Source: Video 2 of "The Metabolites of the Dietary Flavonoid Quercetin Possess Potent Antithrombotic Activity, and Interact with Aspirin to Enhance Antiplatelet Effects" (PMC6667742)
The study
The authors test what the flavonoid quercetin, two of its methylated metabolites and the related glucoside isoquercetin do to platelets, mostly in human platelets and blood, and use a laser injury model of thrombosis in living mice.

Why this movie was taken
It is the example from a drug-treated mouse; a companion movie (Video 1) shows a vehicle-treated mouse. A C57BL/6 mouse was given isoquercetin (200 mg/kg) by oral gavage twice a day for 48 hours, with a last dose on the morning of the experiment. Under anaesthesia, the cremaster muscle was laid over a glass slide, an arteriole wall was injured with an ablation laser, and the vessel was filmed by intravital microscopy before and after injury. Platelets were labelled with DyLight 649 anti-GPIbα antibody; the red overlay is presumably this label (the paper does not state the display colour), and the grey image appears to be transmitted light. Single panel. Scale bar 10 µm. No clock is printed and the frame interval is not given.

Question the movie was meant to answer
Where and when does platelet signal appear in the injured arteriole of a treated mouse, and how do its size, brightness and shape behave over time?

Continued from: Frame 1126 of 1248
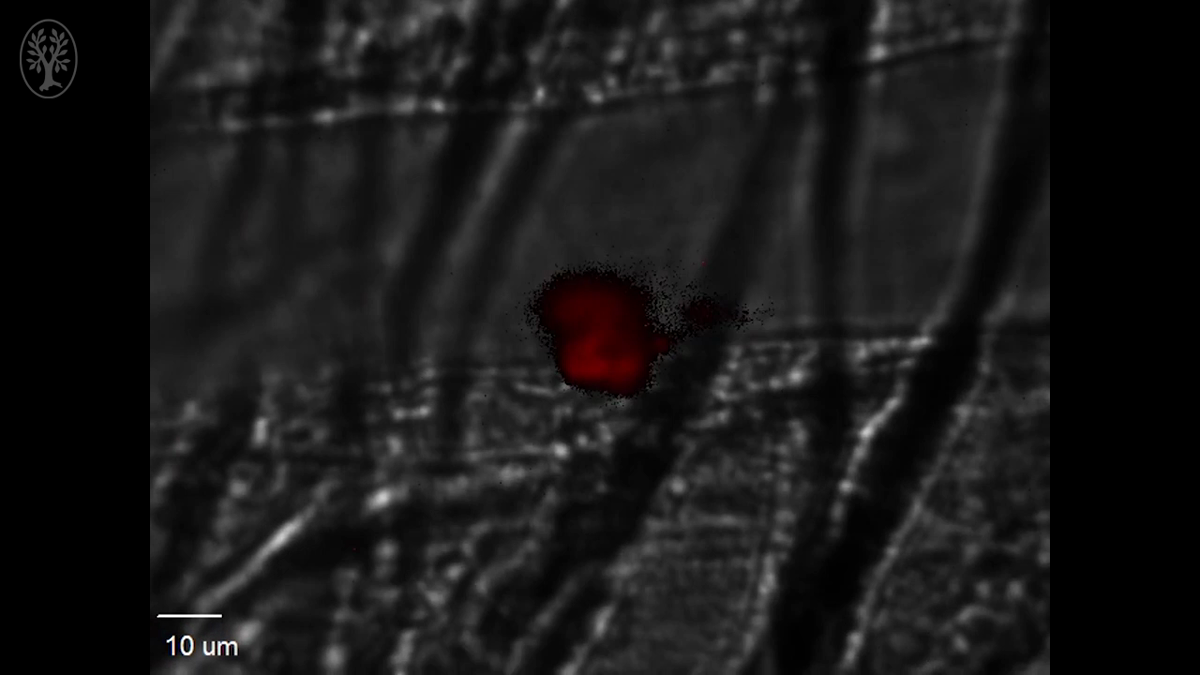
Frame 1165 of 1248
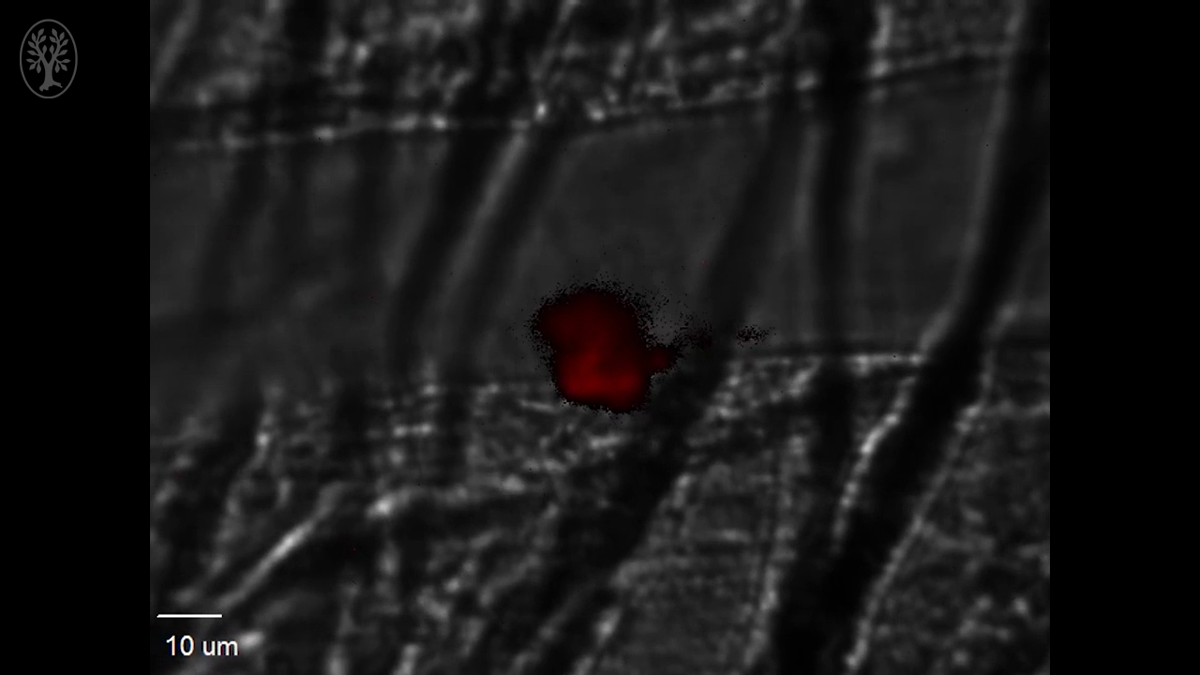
The treated mouse's thrombus loses the last trace of the platelets held just downstream, while its main body stays anchored and nearly constant in size. Most of that patch had already gone before frame 1126; its dim remains fade by about 1138, and by 1165 only faint specks lie close to the nub and about 13 µm beyond it. This slow end fits a few tethered platelets detaching, although departure from the focal plane could look the same.

The base remains the brightest region and does not dim further, whereas the luminal part loses about a quarter of its anti-GPIbα signal. The outer layer therefore probably keeps losing platelets while those at the wall hold, though refocusing as the muscle moves could contribute. The nub persists as a likely attachment point for loose platelets.

The shift of nearly 2 µm carries wall and thrombus together, so it is muscle movement rather than sliding along the endothelium. The body probably has stronger adhesion and αIIbβ3–fibrinogen bonding than its downstream fringe, with little net recruitment now. Falling agonist levels could explain that, but a role for isoquercetin cannot be separated from ordinary late stabilisation.

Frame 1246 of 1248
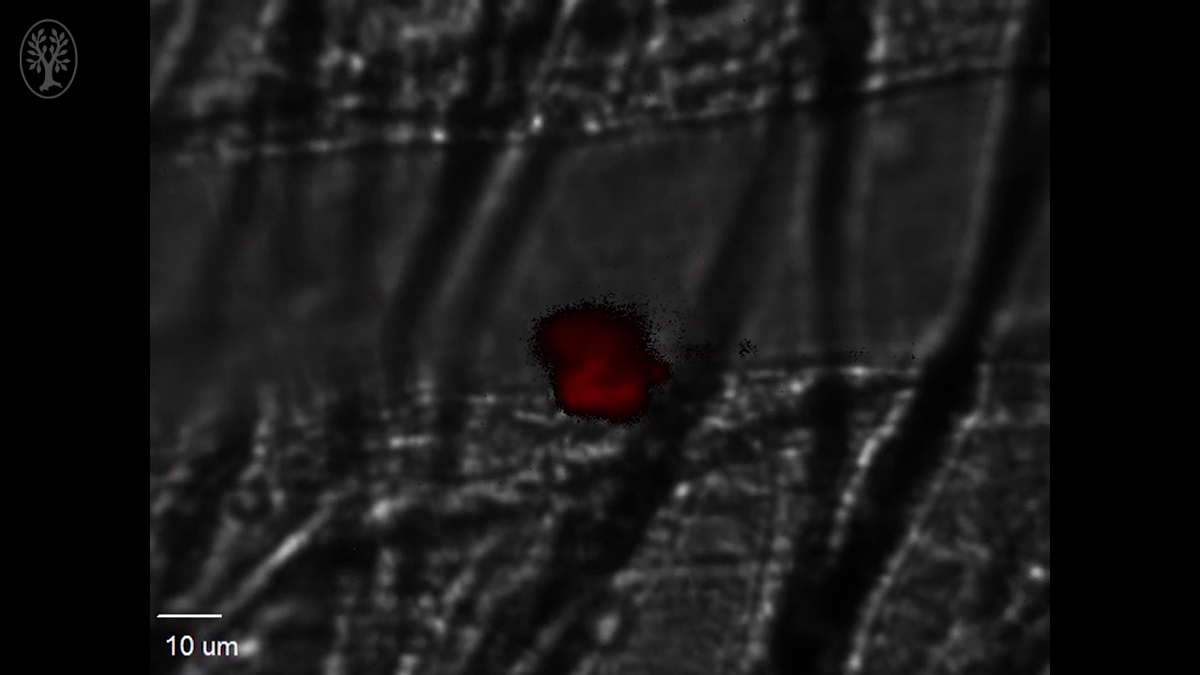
The treated mouse's thrombus ends the recording as a small, anchored mass with little net platelet recruitment. Its base, upstream edge and nub keep their places while muscle movement carries wall and thrombus just over 1 µm together. The body stays about 18 µm wide and reaches roughly a third of the way across the lumen, so neither a new growth cycle nor a large embolus follows.

Anti-GPIbα signal at the base now holds within a few percent, while the luminal part dims by nearly a fifth. Bleaching of the antibody or shedding of GPIbα's outer domain throughout the mass would be expected to dim the base as well, so gradual platelet loss from the outer layer is the better reading, although slight refocusing could also do it. Faint streaks form just downstream of the nub around frames 1174, 1204 and 1231 and fade each time, which fits small numbers of platelets briefly tethering and leaving.

Isoquercetin therefore allowed an initial thrombus, its embolisation, regrowth and repeated outer shedding around a lasting base. Whether it made the mass smaller or less stable needs vehicle-treated mice and measurements across many thrombi.

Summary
In a healthy arteriole, endothelium keeps platelets quiet. Once it is injured, platelets probably tether through GPIbα and VWF, then join through αIIbβ3–fibrinogen under thrombin, ADP and thromboxane, while flow pulls on the growing mass. Only GPIbα is labelled here, so this machinery comes from other work; GPIbα is needed in all tested in vivo models, including laser injury [PMC4284388].

No clock or frame interval is given, so times are frames. Platelets do not accumulate through frame 128. Signal is barely detectable on the lower wall by 136, and by 160 a thrombus reaches about halfway across the lumen. It slides and stretches downstream (172–175), then most of it embolises by 177, leaving a remnant about 7 µm across. Platelets rebuild on that remnant, mostly by 225. The new mass is trimmed by 304, then grows and loses downstream lobes: one peaks near 541 and breaks off in two abrupt steps (541–544 and 565–568); another grows by 709, breaks at 748–751, partly refills and is gone by 796. A smaller shoulder (963–982) is lost by 1006, and a patch held just downstream from 1042 mostly vanishes at 1108–1117. The base stays anchored, and a small thrombus remains at 1246.

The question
Partly answered. Where and when are clear: platelet signal appears on the lower wall, probably at the laser injury, between frames 128 and 144, although the laser pulse is unmarked and delay in seconds unknown. Total signal peaks near 172, falls by about 95% by 178, recovers to a third of that peak near 240 and to about half near 541, then declines to about an eighth. Shape shifts from a long, tailed mass to a compact body about 18 µm wide, with its brightest platelets usually near the base late on (769, 1246). Brightness is only an approximate platelet count, since focus, bleaching and a display cut-off for weak signal contribute.

In the vehicle movie, the first mass also loses most of its signal (about 86%, frames 190–253), but in stages through a long tail. It then regrows to more than three times its first peak (near 433) before shrinking. Early loss is therefore not peculiar to treatment; abrupt loss and weak regrowth are the visible differences. One mouse each, with unknown display settings, cannot show what isoquercetin changed.

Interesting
1. The thrombus breaks repeatedly and suddenly on its downstream, luminal side while platelets at the wall remain (175–178, 541–544, 565–568, 748–751). Cohesion between outer platelets may be weaker than wall adhesion. The pattern is clear; the mechanism is uncertain. Label P-selectin and fibrin, and compare many treated and vehicle thrombi, with and without P2Y12 blockade.

2. Later regrowth lobes become smaller, and net recruitment is slight after 1165. Local agonists may fade or the surface may become less adhesive; growth, shrinkage and stabilisation are also usual in untreated non-occlusive thrombi [PMC13004377]. Confidence is moderate for the trend in this thrombus and low for its cause. Measure volume in 3D and image thrombin activity and platelet calcium; a second laser pulse would test whether the platelets can still respond.

3. Base signal falls by about a quarter between roughly 1000 and 1130, then holds, while the luminal part keeps dimming to the end. Platelet loss from the outer layer could explain the later change; focus, bleaching, platelet loss or shedding of GPIbα's outer domain could each explain the earlier one. Confidence is low. Add an anti-CD41 label, include bleaching controls, and use ADAM17-deficient platelets.

